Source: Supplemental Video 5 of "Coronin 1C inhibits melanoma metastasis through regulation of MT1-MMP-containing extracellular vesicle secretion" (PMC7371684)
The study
The authors combine a conditional knockout of Coronin 1C, an F-actin-binding protein, with a mouse model of PTEN/BRAF-driven melanoma, and test its role in tumour growth, metastasis, invasion and matrix degradation. A Coronin 1C-null cell line (Null) was isolated from a brain metastasis in one of these mice.

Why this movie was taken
It is part of the tests of MT1-MMP, a membrane-type matrix metalloproteinase. Null cells carrying the second of two shRNAs against MT1-MMP (sh2) were formed into a multicellular spheroid by hanging drop and embedded in 1 mg/mL rat tail collagen. Single greyscale panel; the Null cells express TdTomato, which is probably the signal shown, though the channel is not stated. Each frame is a maximum intensity projection of 51 confocal planes across 200 µm. The printed clock (hours:minutes) runs from 00:00 to 16:00, about 10 min per frame. The scale bar is probably 100 µm, as in the matching figure stills.

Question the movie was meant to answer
How do Null cells depleted of MT1-MMP behave in a 3D collagen matrix, and do they leave the spheroid and move into the surrounding gel?

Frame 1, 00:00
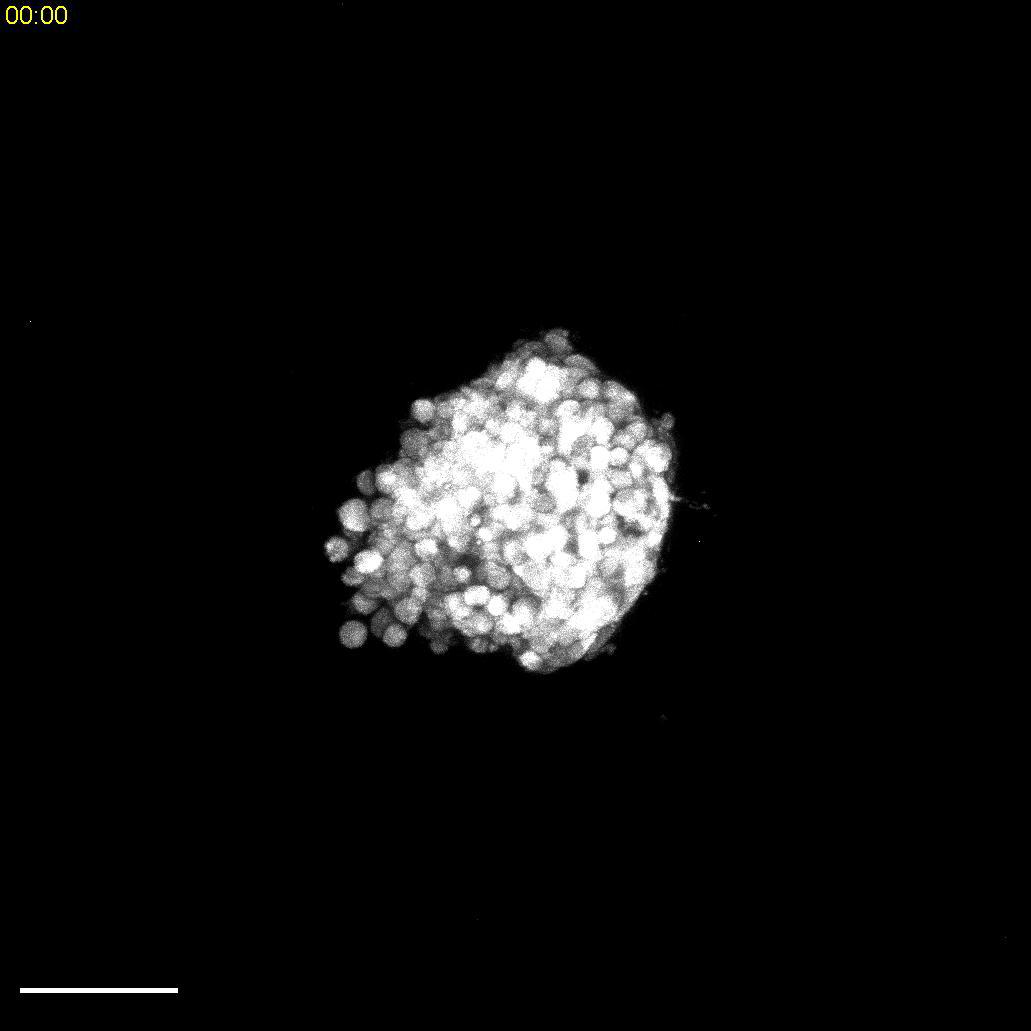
The melanoma cells sit as a ball inside a mesh of type I collagen, a simple model of a tumour facing dermal matrix. To leave, a cell must grip fibres through integrins, extend actin-driven protrusions, pull with actomyosin, and either squeeze its nucleus through the pores or widen them. MT1-MMP, anchored in the plasma membrane, cleaves collagen right at the cell surface and activates proMMP-2, so it is a main tool for opening such a path. These cells lack Coronin 1C and have MT1-MMP knocked down, so the experiment asks whether they can still invade, perhaps using residual protease or the gel's existing gaps.

At this point invasion has barely begun, if at all. Nearly all cells that can be resolved are round, about 15–20 µm across if the bar is 100 µm, and none lies clearly separated in the gel. Cohesion is uneven: one flank is a loose heap of spherical cells, probably weakly adherent or disturbed during embedding, while the opposite flank has a smooth edge where some cells look flattened. From that edge one thin, broken process reaches into the collagen, possibly an early protrusion or a strand of debris. The collagen itself is unlabelled, and projection merges cells at different depths.

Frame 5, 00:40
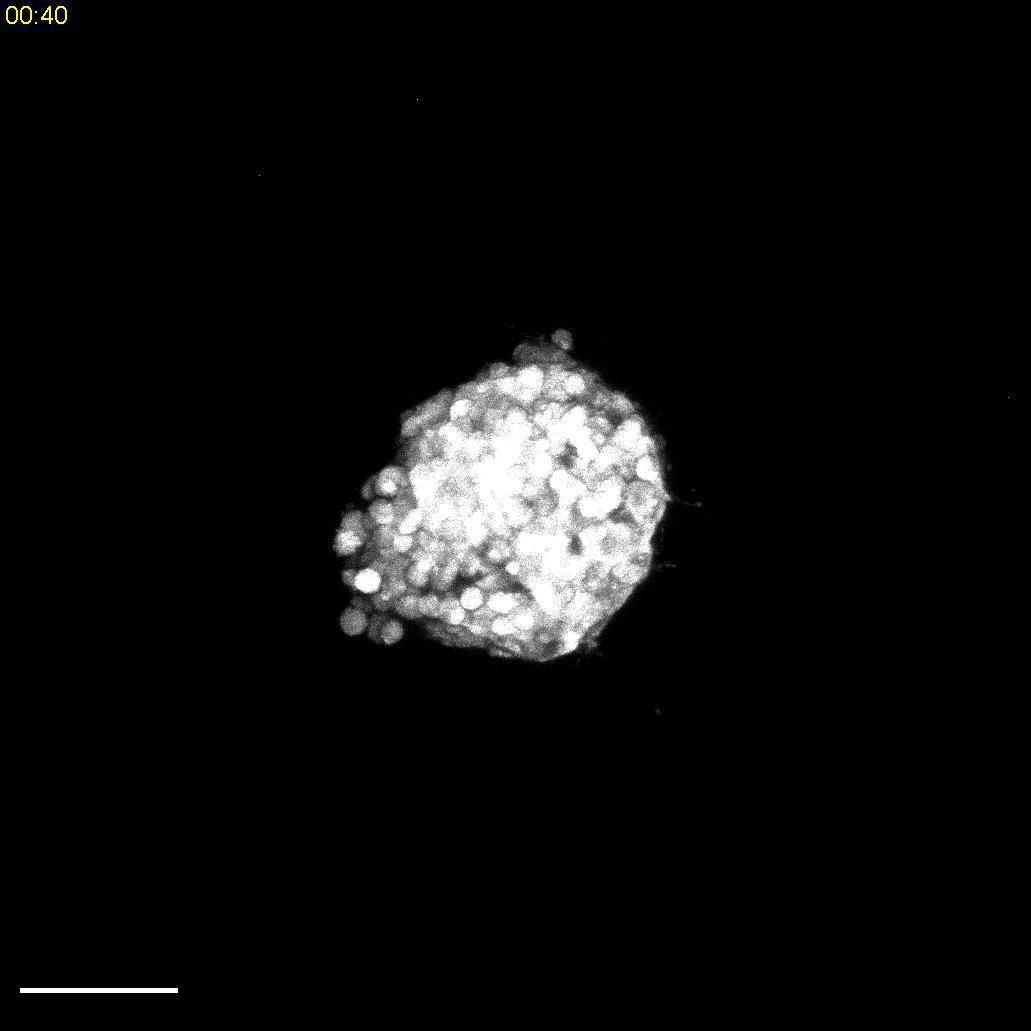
The cells are pulling together and spreading along the spheroid's surface rather than leaving it. Along two stretches of margin that were knobbly with round cells, next to the loose heap, cells now look flattened or elongated and the outline is smoother and slightly tighter. Probably they are strengthening cell–cell and cell–collagen adhesions while cortical actomyosin draws the surface taut, as freshly embedded spheroids often do; some rotation or settling in the gel could also contribute. The outermost cells of the heap remain round, so they have not yet gained much grip.

The thin process stays attached to the same flank at about 20 µm, which favours a cell extension or retraction fibre over loose debris. A second, fainter one now shows further along that flank, with fine hairs elsewhere on the edge. Cells thus seem able to probe the matrix despite MT1-MMP knockdown, since thin protrusions fit through existing pores. No cell body has followed.

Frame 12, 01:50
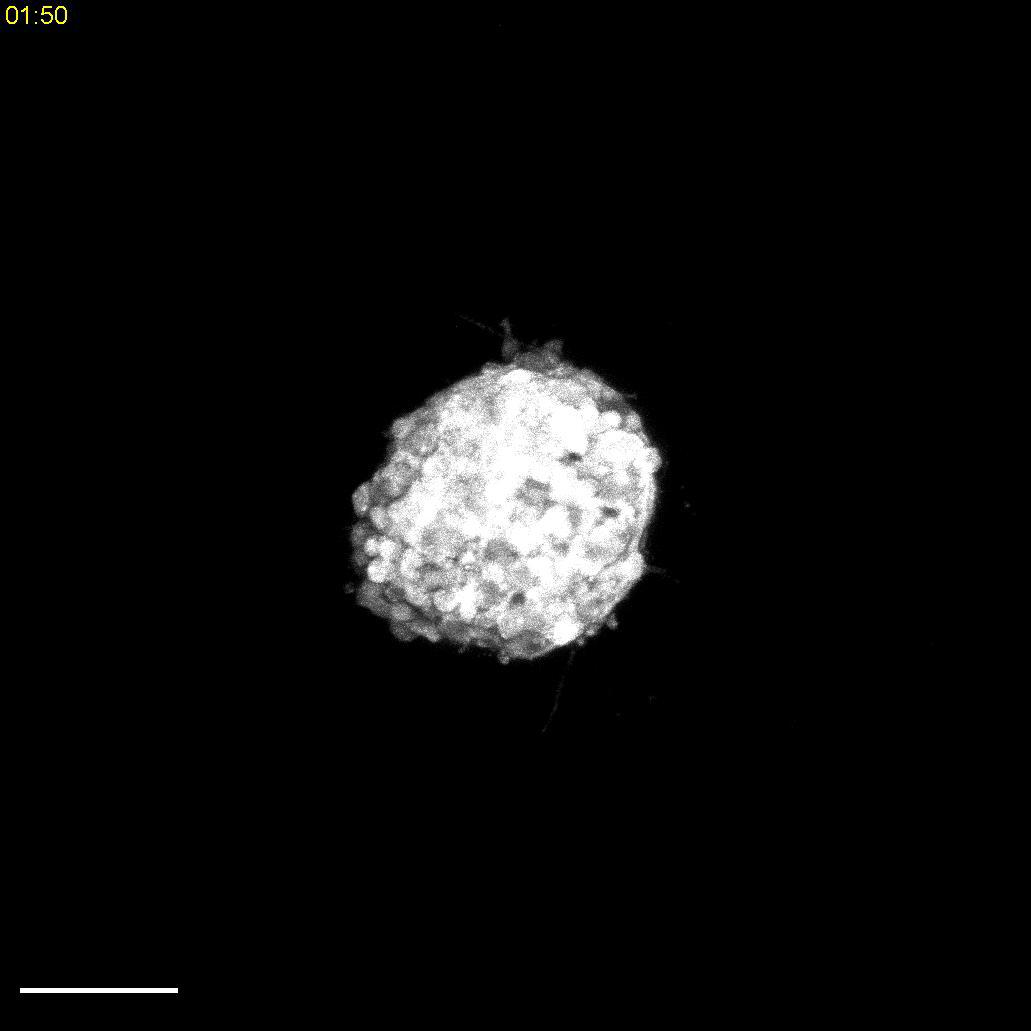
The spheroid is compacting while its surface cells probe the collagen, so cohesion still outweighs escape. The loose heap has been drawn in steadily: its outermost round cells, which jutted out singly, now sit against the mass, leaving a rounder, bumpy flank 10–20 µm further in. Strengthening cell–cell adhesion and actomyosin tension are the likely cause; some rotation could add to it.

Probing has become more active and is reversible. At the small cap of cells on one pole, a round cell gave way to pointed ones. One sent out a spike by 01:20 that was gone ten minutes later, and another has since formed. A thin process about 50 µm long, seen from 01:20, now reaches from the opposite pole, while the first flank process has withdrawn or broken, leaving only specks beyond the edge. Such turnover suggests cells gripping fibres and letting go. Their bodies stay put, though whether the nucleus, adhesion or lost MT1-MMP holds them back cannot be told here.

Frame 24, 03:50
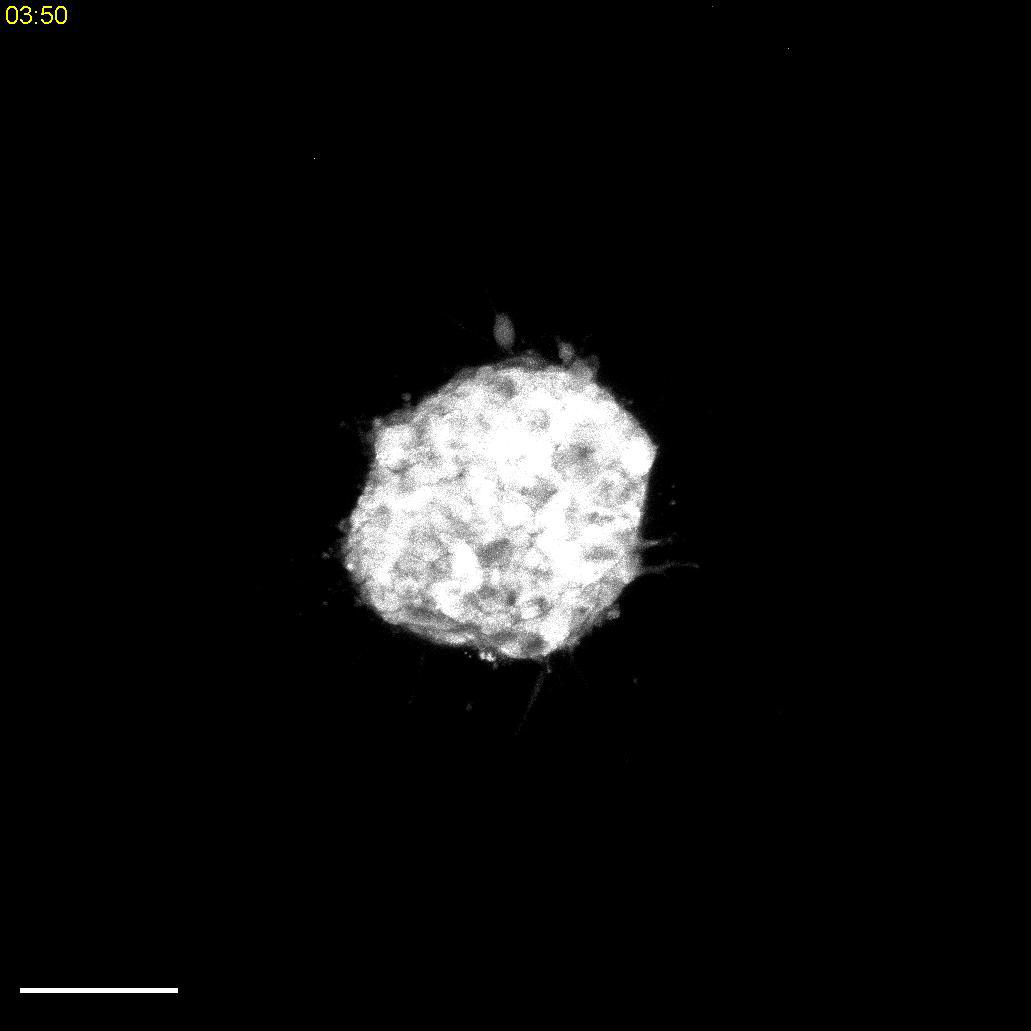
One cell has now moved its body off the spheroid, so depletion of MT1-MMP does not completely block exit. The spike at the small polar cap thickened into a narrow cell by about 02:50. At 03:50 this cell is a spindle-like oval, roughly 13 by 25 µm, with a narrow dark gap between it and the mass, though a tail too thin to detect could still link them. It has hardly advanced since 03:10, so it probably used existing pores or residual protease and then stalled.

The rest of the surface is knitting together. The round cells of the former heap have merged into a smoother margin, while overall width barely changed, so compaction has slowed. Straight or concave edges between pointed corners suggest actomyosin tension held at a few anchor points. On the flank of the first process, the margin tented outward and now bears two processes, the longer about 35–40 µm, suggesting grip on collagen. Opposite, a process present at 02:50 has thinned and broken into specks by now.

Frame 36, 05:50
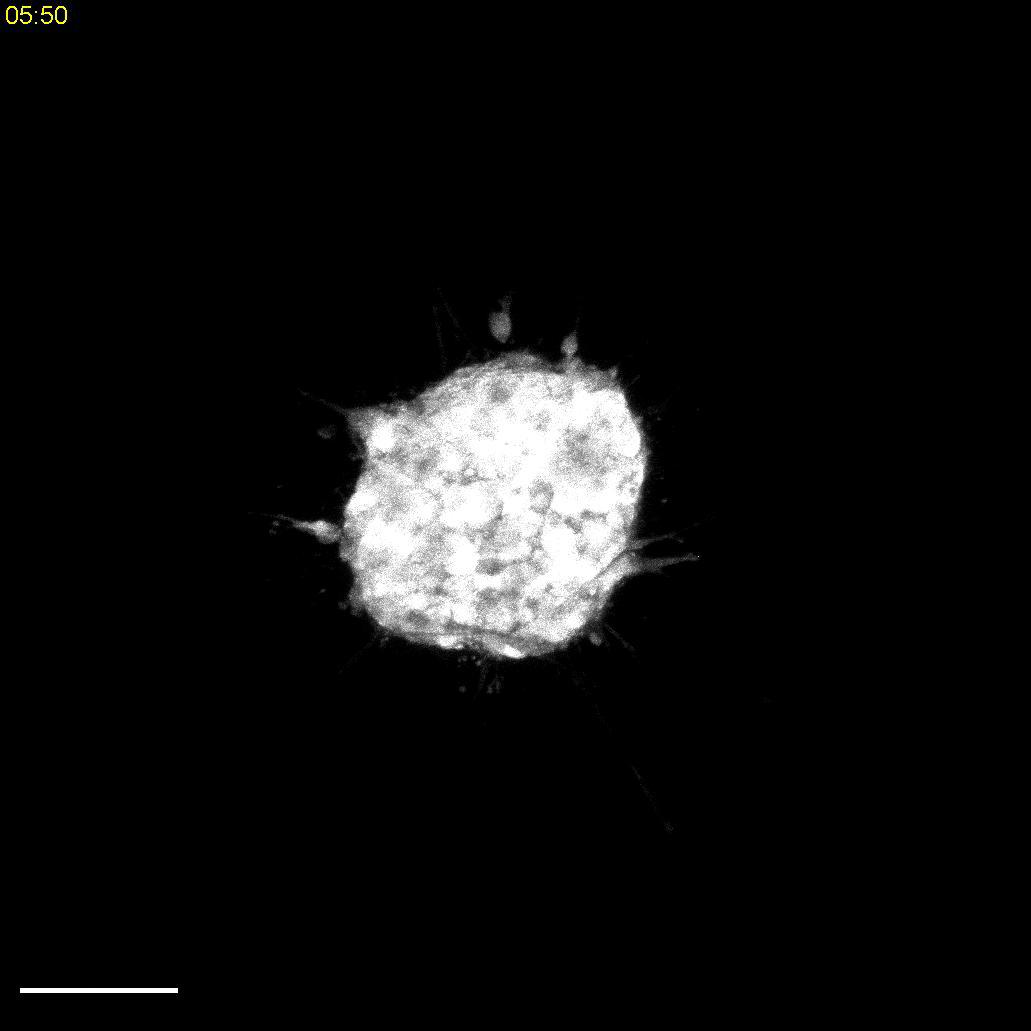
The spheroid is shifting from probing toward single-cell exit, but bodies lag well behind protrusions. On the former heap flank, a rounded cell bulged out by 04:30, then became spiky by 04:50; it is now a narrow body, about 10 by 20 µm, against the surface with a process 30–40 µm long ahead of it. A second cell at the polar cap has drawn out onto a thin neck, and a nearby corner cell has spread into a pointed wedge. The first escaper has grown an outward process since about 05:10, yet its body has hardly moved in two hours. So actin-driven extension and polarity look intact, and the slow step is probably bringing the nucleus and cell body through the pores, as expected if pericellular collagenolysis is reduced.

The paired processes kept their reach while their base thickened, suggesting lasting anchorage. Away from that flank, a faint, broken thread reaches about 130 µm into the gel, perhaps one very thin protrusion along a fibre. Overall size is unchanged, so compaction has essentially stopped.

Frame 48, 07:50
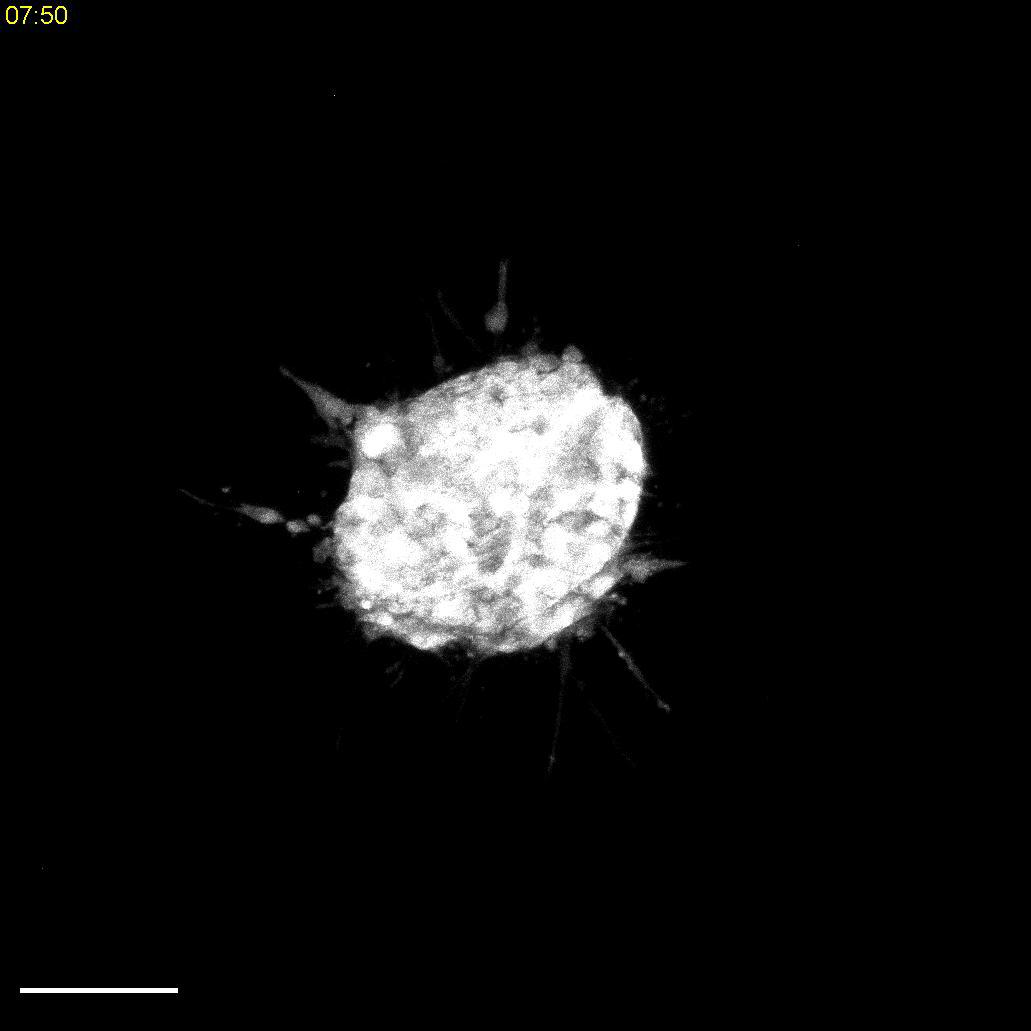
Translocation has now caught up with protrusion in one cell, so a cell body can pass through this gel despite the knockdown. On the former heap flank, the narrow cell stayed against the spheroid until about 06:30, drew out into a spindle, then pulled clear, mostly after 07:10. Its body is now about 35 µm further out, with a long leading process and small rounded bodies behind, under 10 µm across. These could be pieces shed as the stretched rear detached, or a small cell trailing along the same strand; one frame of separation cannot decide. The corner cell has pushed a thick cone about 50 µm out, but its base remains in the mass.

Success is uneven. The first escaper lost its process, rounded up, then regrew one of about 30 µm between 07:30 and 07:50 without advancing. The second cap cell slid back from its neck onto the surface. The 130 µm thread has shortened, while two new thin processes reach 65–80 µm. Pore size, grip or residual protease probably varies locally, but the movie cannot separate them.

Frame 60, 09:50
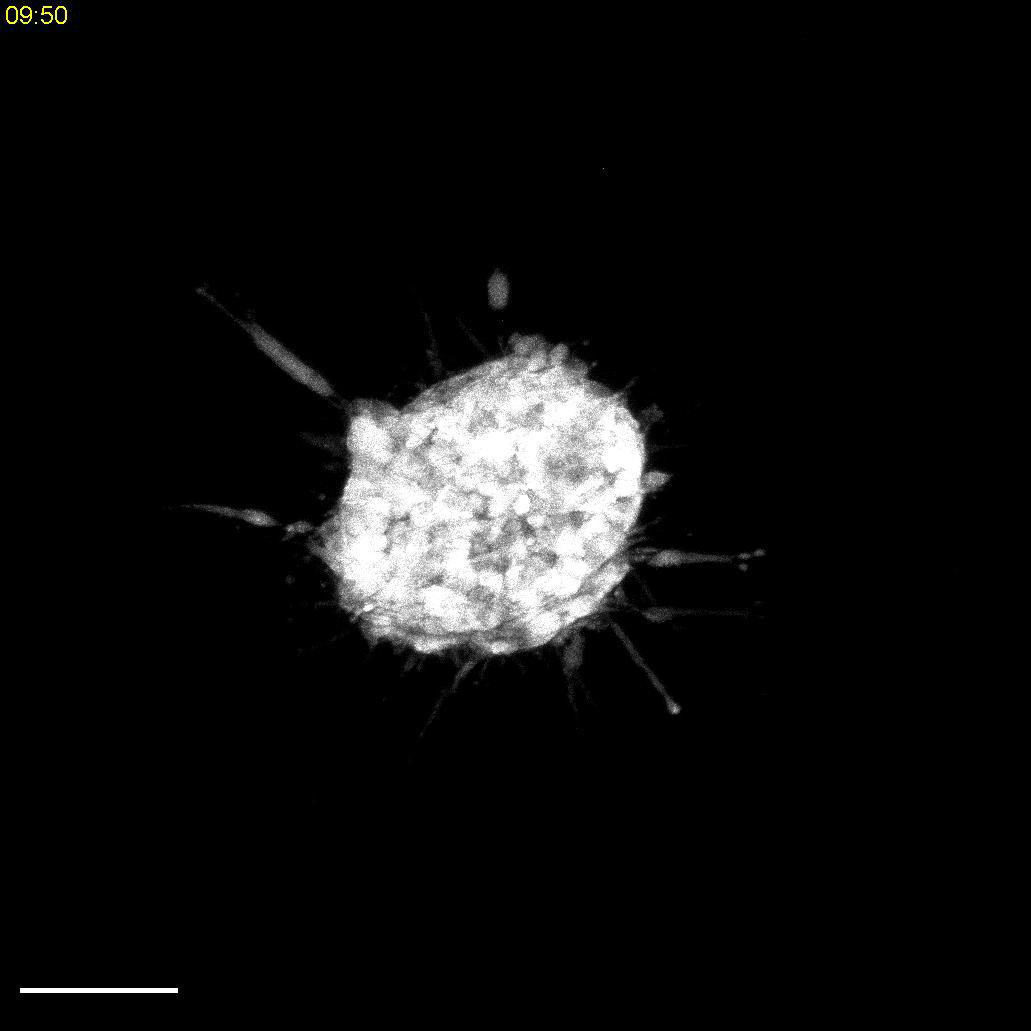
Exit has become a repeated behaviour: several surface cells are now turning protrusions into movement of the body. The corner cell thinned and pulled its rear out of the mass, mainly after 08:50, becoming a spindle with a body about 75 µm long and 12–14 µm wide. Its tip advanced some 70 µm, leaving only a thin tail behind. This narrow shape suggests it threads a tight track with its nucleus elongated, though the nucleus is unlabelled. The first escaper crept about 20 µm into the space its process had occupied, losing that process as it went, so its long stall was reversible.

On the flank of the paired processes, one cell drew out behind a process about 60 µm long that branches near its tip, and a neighbour emerged beside it. Protrusion still does not ensure progress. The heap-flank escaper moved only another 10–15 µm by 08:30, then stalled. Beside the paired-process flank, a long process lost about 50 µm within ten minutes, between 09:10 and 09:20, then regrew; so fast a collapse fits sudden loss of grip under tension. Uneven residual MT1-MMP, other proteases or pore size could each explain this. The spheroid itself has hardly changed size, so invasion remains a minority activity.

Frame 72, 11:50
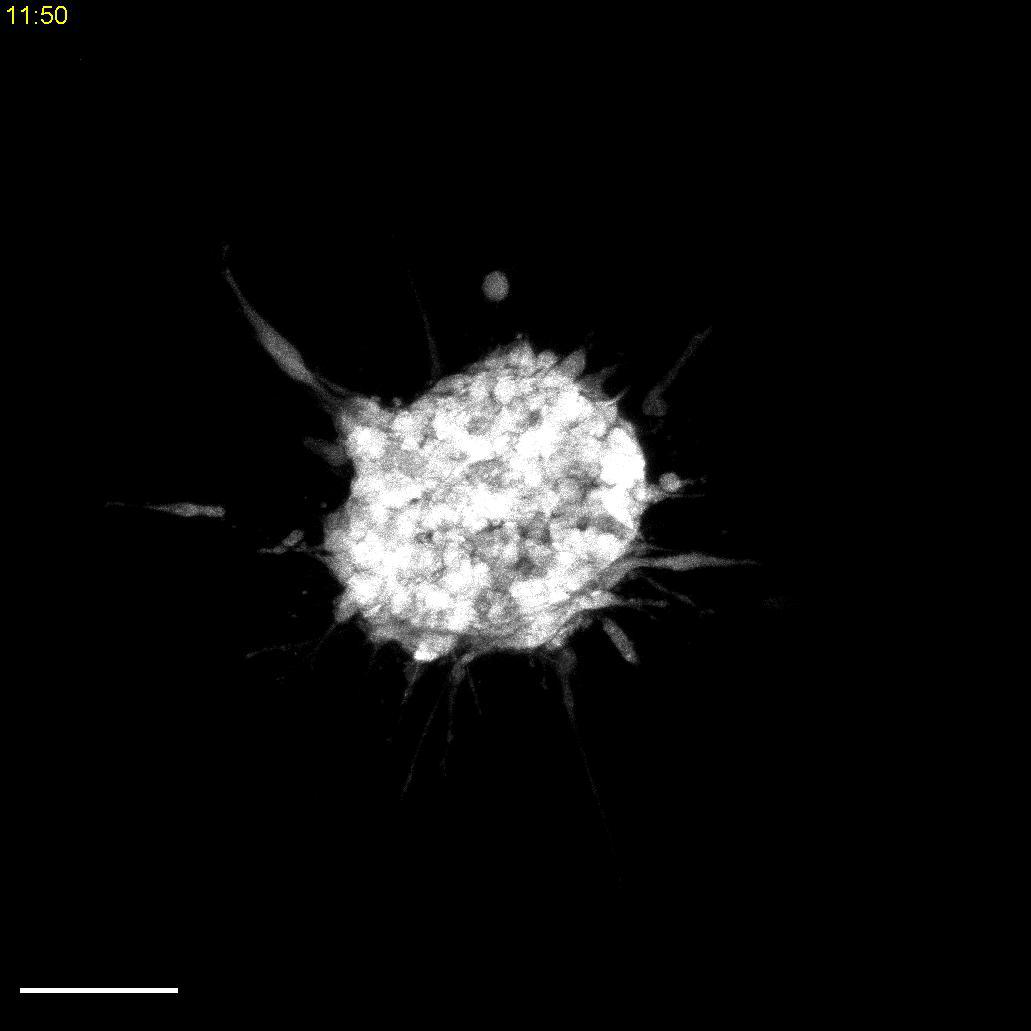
One cell has now completed a full exit, while others stop and restart. The neighbour of the paired-process cell released its rear between 10:50 and 11:10 and carried its whole body about 75 µm further out over the interval, fastest after 10:50. It had shortened its front before letting go, as expected if contraction freed the rear. By 11:50 it is faint, probably nearing the edge of the imaged depth. The heap-flank escaper, still since about 08:30, has advanced its body about 35 µm, mostly after 10:30. A small body behind it did not follow and has sent out its own process, which favours a small trailing cell over a shed piece of tail.

The corner cell, by contrast, forked at its front, dropped its old tip and extended a new one at a different angle. Its body barely moved, suggesting competing protrusions choosing a track. The first escaper has rounded up again. The long process beside the paired-process flank, which had regrown past its former reach, collapsed again by about 60 µm between 10:20 and 10:30, and a short, thick cell now occupies its base. Repeated loss of grip under actomyosin tension would fit. Most cells stay in the spheroid, though a new process of about 55 µm and a thread of about 120 µm show that probing continues.

